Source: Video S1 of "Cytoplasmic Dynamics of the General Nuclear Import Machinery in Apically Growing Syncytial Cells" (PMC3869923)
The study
The authors tag two nuclear import carriers, KapA (importin-α) and KapB (importin-β1), with fluorescent proteins and examine where they are in living hyphae, which are long, tip-growing cells with many nuclei. They also test what the cytoskeleton and its motor proteins contribute, using drugs and mutants.

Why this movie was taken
It is part of the basic description of KapB in untreated vegetative hyphae. The strain (MAD1266) is haploid and expresses KapB::GFP; no motor mutation or drug is involved. There is one panel and one marker, GFP fused to KapB, so the signal reports where KapB is. The image is shown in grey with a light background and appears to be contrast-inverted, so darker should mean more KapB::GFP. It is a rapid video stream of 50 frames; the printed clock, in seconds, runs from 0.00 to 4.90, about 0.1 s per frame. The caption gives 7 frames per second, apparently the playback rate. There is no scale bar in the frames.

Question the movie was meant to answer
How is KapB::GFP distributed in a living hypha, and does that distribution change, if at all, over a few seconds?

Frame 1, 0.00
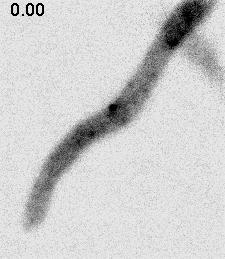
KapB, the fungus's importin-β1, is spread through the whole cytoplasm of this hypha, with several local concentrations on top. A hypha is a tip-growing tube whose nuclei share one cytoplasm, so all of them draw on a common pool of carriers. In eukaryotes generally, importin-β1 binds cargo directly or through importin-α (KapA here), carries it through nuclear pores by touching their FG-repeat nucleoporins, drops it inside when RanGTP binds, and returns to the cytoplasm. A carrier cycling this way should be partly soluble and partly at nuclei.

The frame fits that: KapB::GFP fills the tube up to the rounded end, probably the apex, where signal is weaker, perhaps because the tip is thinner or out of focus. The strongest, elongated accumulation lies far behind that end and is probably one or more nuclei, though no nuclear marker confirms it. A compact, intense spot sits near the cell edge at the bend, with a weaker one closer to the tip. These are too small to be obvious whole nuclei; they could be KapB clustered on a structure or part of a nuclear envelope.

One frame cannot show whether the spots are anchored or travelling. The fast stream tests that, in cells with motors and cytoskeleton intact.

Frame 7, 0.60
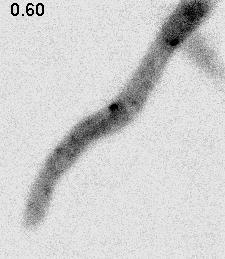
KapB now separates into a stable pattern and a more changeable one. The intense spot at the bend holds its place beside the cell edge for the whole 0.6 s. Free KapB in cytoplasm would disperse well within that time, so this cluster is probably bound to something anchored, or to a structure too large to drift far.

The large accumulation farther back, the probable nucleus or nuclei, also stays put, with a persistent dense patch at its tip-facing end. That could be KapB concentrated at part of the nuclear envelope, but nothing here identifies it.

The weaker spot on the tip side of the bend shifts slightly away from the tip, then fades into the cytoplasmic signal. Faint specks behind the bend also change position, though they are hard to follow. Motor transport, diffusion or movement out of focus could each explain this; so short a displacement does not establish directed transport.

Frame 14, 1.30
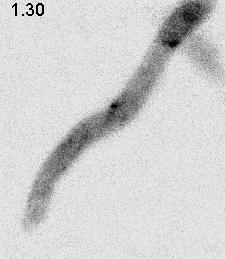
KapB now travels both ways along the hypha. A faint speck near the tip runs backward along the inner side of the curve, covering nearly one and a half cell widths between 0.60 and 1.10, then roughly holds position to 1.30. On the opposite, outer side a stronger KapB speck moves toward the tip in each frame from about 0.70 to 1.30, covering a little over one cell width. Steps that keep one direction are rare for diffusion, and opposite movements in neighbouring stretches of the same tube rule out bulk cytoplasmic flow as a common cause.

This suggests KapB rides structures moved by motors. In A. nidulans, microtubule plus ends face the hyphal tip (PMC9802684), so dynein would carry cargo backward and a kinesin forward; the movie shows neither motors nor tracks.

The cluster at the bend remains in place but looks smaller by 1.30. Its contrast with the surrounding cytoplasm has not fallen, so KapB is probably not leaving; all the fluorescence has faded by roughly a sixth, which shrinks the saturated core. The dense patch on the probable nucleus also persists, so anchored and mobile KapB coexist.

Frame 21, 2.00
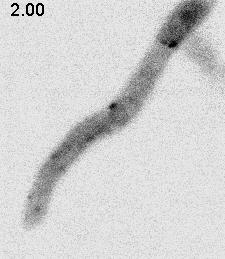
KapB now leaves the bend for the tip in the clearest run so far. A small concentration beside the bend cluster can be followed in every frame from 1.30 to 2.00, crossing from mid-tube to the inner side of the curve and covering about one and a third cell widths. Its steady pace is what a motor-driven structure would give, probably a kinesin on microtubules, although neither is visible.

The outer-side KapB speck that was already running tipward continues to about 1.70, then stays put to 2.00. Nearer the tip another outer-side speck also moves forward until about 1.60 and stops. KapB carriers therefore seem to alternate runs with pauses, and neighbours pause independently.

Backward movement is less certain here: an inner-side speck steps away from the tip from 1.40 to 1.60 before it meets the larger concentration coming the other way and can no longer be separated from it. A compact spot just behind the tip, visible from 1.80, barely moves.

The cluster at the bend keeps its position. The probable nucleus and its dense patch also persist.

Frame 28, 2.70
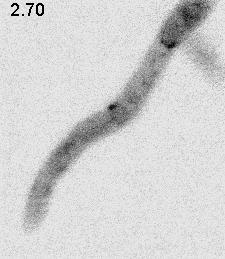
KapB keeps moving toward the tip while its large clusters stay put. The concentration that left the bend goes on along the inner curve, fades at 2.30 to 2.40, and reappears farther forward on the same side from 2.50 to 2.70. If this is one structure, which its steady pace suggests, it covers about two cell widths in this interval. From 2.50 to 2.70 a faint concentration in mid-curve steps backward, consistent with dynein-driven transport, though three steps against a noisy cytoplasm make this tentative.

Another small KapB spot, just behind the tip, barely moves between 2.00 and 2.40 and is faint by 2.50. It was probably held or confined, then moved out of focus, dispersed or was carried off.

The bend cluster now looks like part of a nucleus. Around 2.10 to 2.30 it touches a rounded body outlined by KapB, with a small KapB-poor pocket behind, perhaps a nucleolus. KapB docked at nuclear pores would draw such an outline, and the cluster would then be a dense site on the envelope; no nuclear marker confirms it. The dense patch farther back likewise resembles a short curved rim.

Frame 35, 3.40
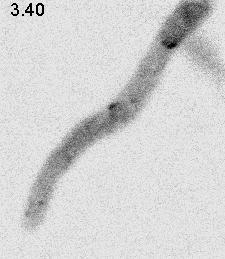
KapB is carried all the way into the last stretch of the hypha. At 2.90 two small concentrations stand on opposite sides of the tube some way behind the tip. The inner-side one, in line with the run that began at the bend, moves forward by nearly two cell widths from 2.70 to 3.30, although it is faint around 3.00, and then stops. The outer-side one advances in each frame from 3.10 to 3.40, closer to the tip. In A. nidulans microtubule plus ends face the tip (PMC9802684), so a kinesin is the likely driver, though neither motor nor track is visible.

Other KapB moves back at the same time. A faint speck on the outer side leaves mid-curve and steps away from the tip from 3.00 to 3.40, probably continuing the backward movement suspected by 2.70, while another concentration stays behind at a mid-curve site. A speck between the bend and the rear accumulation also moves rearward.

The bend cluster keeps its place but dims at 3.30 to 3.40. The dense patch farther back does not dim with it, so bleaching or a focus change of the whole field is a poor explanation; a local tilt or some loss of KapB is possible. That patch remains rim-like.

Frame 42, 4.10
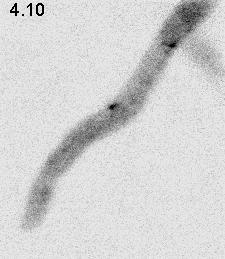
KapB's carriers now diverge: one halts, one reaches the tip and another heads back. The inner-side speck stays at about its 3.40 position until 4.00, so its carrier probably paused, detached from its track or became tethered; at 4.10 it is broader and roughly half a cell width farther back. The outer-side speck instead continues forward to 3.60 and is lost just behind the tip. In mid-curve, a speck on the inner side moves away from the tip from 3.40 to 3.80, covering about one cell width, and a faint concentration at 4.10 fits its continuation. Dynein would be the likely driver of this run, though no motor is visible. Beside its path, a mid-curve KapB spot stays nearly still from 3.50 to 3.90, so mobile and confined KapB lie side by side.

The bend cluster becomes intense again from 3.70 without leaving its site. Recovery rules out bleaching as the cause of its dimming; a local tilt or focus change is simplest, though renewed binding is possible. The dense patch on the rear probable nucleus contracts from a short rim to a compact spot on one side, perhaps because the envelope tilts. KapB elsewhere remains broadly cytoplasmic.

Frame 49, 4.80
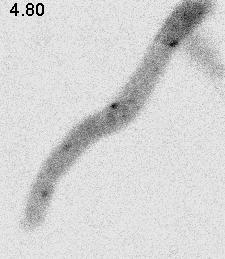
KapB remains held at several sites while one speck is still carried backward. From 4.40 to 4.70 a small concentration steps away from the tip and closes on the tip-facing side of the probable nucleus at the bend. Its pace and line match the backward run seen in mid-curve up to 4.10, so it is probably the same structure, followed for several cell widths. Dynein would carry cargo this way, and microtubule minus ends in A. nidulans lie at spindle pole bodies or septa (PMC9802684), but no track is visible.

The concentration near the tip becomes a compact speck by 4.30 and then holds its new position, so its backward shift around 4.10 was a short step, not a run. Its carrier is probably paused or tethered. At 4.80 KapB is again visible at the mid-curve site occupied earlier.

Farther back, the dense patch again extends partly across the hypha at 4.40 to 4.60, with a weaker spot near the opposite side. A septum could give that, since KapB steps up here across the full width. However, the patch and the bend cluster have both shifted slightly rearward since 4.00, about a tenth of a cell width, while the hypha's outline has not. A wall-fixed septum should not move, so a nuclear envelope remains the better reading.

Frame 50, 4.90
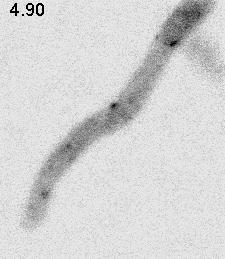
KapB's distribution hardly changes in this last 0.1 s. The clusters at the bend and near the tip stay put, and the mid-curve speck reappears almost where it was. It is therefore unlikely to be noise, but its slight backward shift is too small to count as transport.

Farther back, the dense KapB patch is again a short bar, with a faint spot at the opposite cell edge. A ring at a septum, seen side-on, could give such a pair, but so could the end of a nuclear envelope that spans the tube. The patch has shifted slightly along the hypha during the movie, with the edge of the KapB-rich body behind it, which suits a nucleus better than a wall-fixed septum. Without a wall or nuclear marker, neither is proved.

Over 4.9 s, KapB keeps a stable overall distribution: a broad cytoplasmic pool, a few long-lived clusters that probably sit on nuclei, and faint specks that make runs of one to several cell widths both ways, with pauses, probably motor-driven.

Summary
KapB imports cargo into nuclei by cycling between cytoplasm and nuclear pores, so the many nuclei of a hypha should draw on a shared soluble pool. Here KapB::GFP fills the tube throughout, with local clusters on top. An intense cluster stays beside the cell edge at the bend from 0.00 to 4.90, touching a rounded body outlined by KapB that is probably a nucleus. A dense patch farther back also persists, varying between bar and spot; it probably caps another nucleus, though a septum is not excluded.

Fainter KapB specks run along the tube at about two cell widths per second. The best example leaves the bend at 1.30, goes about five cell widths toward the tip by 3.30, and then stops. Others move away from the tip, from 0.60 to 1.10 near the tip and from about 3.10 to 4.70 back to the bend. Simultaneous opposite movements argue against bulk flow and suggest kinesin and dynein on microtubules, neither of which is visible. Total signal falls by about a third, probably through bleaching.

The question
The movie answers this well for seconds-scale behaviour. KapB is broadly cytoplasmic with a few concentrated sites, and that overall distribution is stable: 0.00, 2.70 and 4.90 show the same bend cluster and the same dense patch farther back. Within it, small concentrations travel and pause in fractions of a second to seconds, in both directions. The frames from 1.30 to 2.10, 3.10 to 3.60 and 4.40 to 4.70 show this best; the longest tracks include faint stretches, so joining their parts is an inference. One focal plane and fading limit confidence. The movie cannot identify motors, give speeds in micrometres without a scale, or prove which signal is nuclear. The study's movie of KapB::GFP without the kinesin-3 gene uncA shows mostly stationary spots and no comparable fast runs, which supports dependence on that motor.

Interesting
First, both long-lived clusters may be dense KapB sites on nuclear envelopes. The bend cluster sits on the edge of a KapB-outlined body with a KapB-poor pocket behind it, and another KapB::GFP movie of the study shows an oval rim with one intense spot at its edge. Both clusters shift along the hypha by up to about a fifth of a cell width. Confidence is moderate. A spindle pole body is one candidate for the site, since microtubule minus ends lie there or at septa (PMC9802684). Nuclear, spindle-pole and cell-wall markers would test it.

Second, the bend cluster dims at 3.30 to 3.60 and recovers from 3.70 while staying at its site. The rear patch does not dim with it, so a focus change of the whole field is unlikely. A local tilt of the nucleus could do this, or KapB could exchange. Confidence is low; photobleaching the cluster alone, with a z-stack, would help.

Third, a KapB speck stops near the tip after its long run, makes a short backward step around 4.10 and then holds, while a neighbour continues almost to the tip. It may be waiting between kinesin and dynein runs. Confidence is low. Longer two-colour imaging with labelled microtubules, then a dynein mutant, would test this.

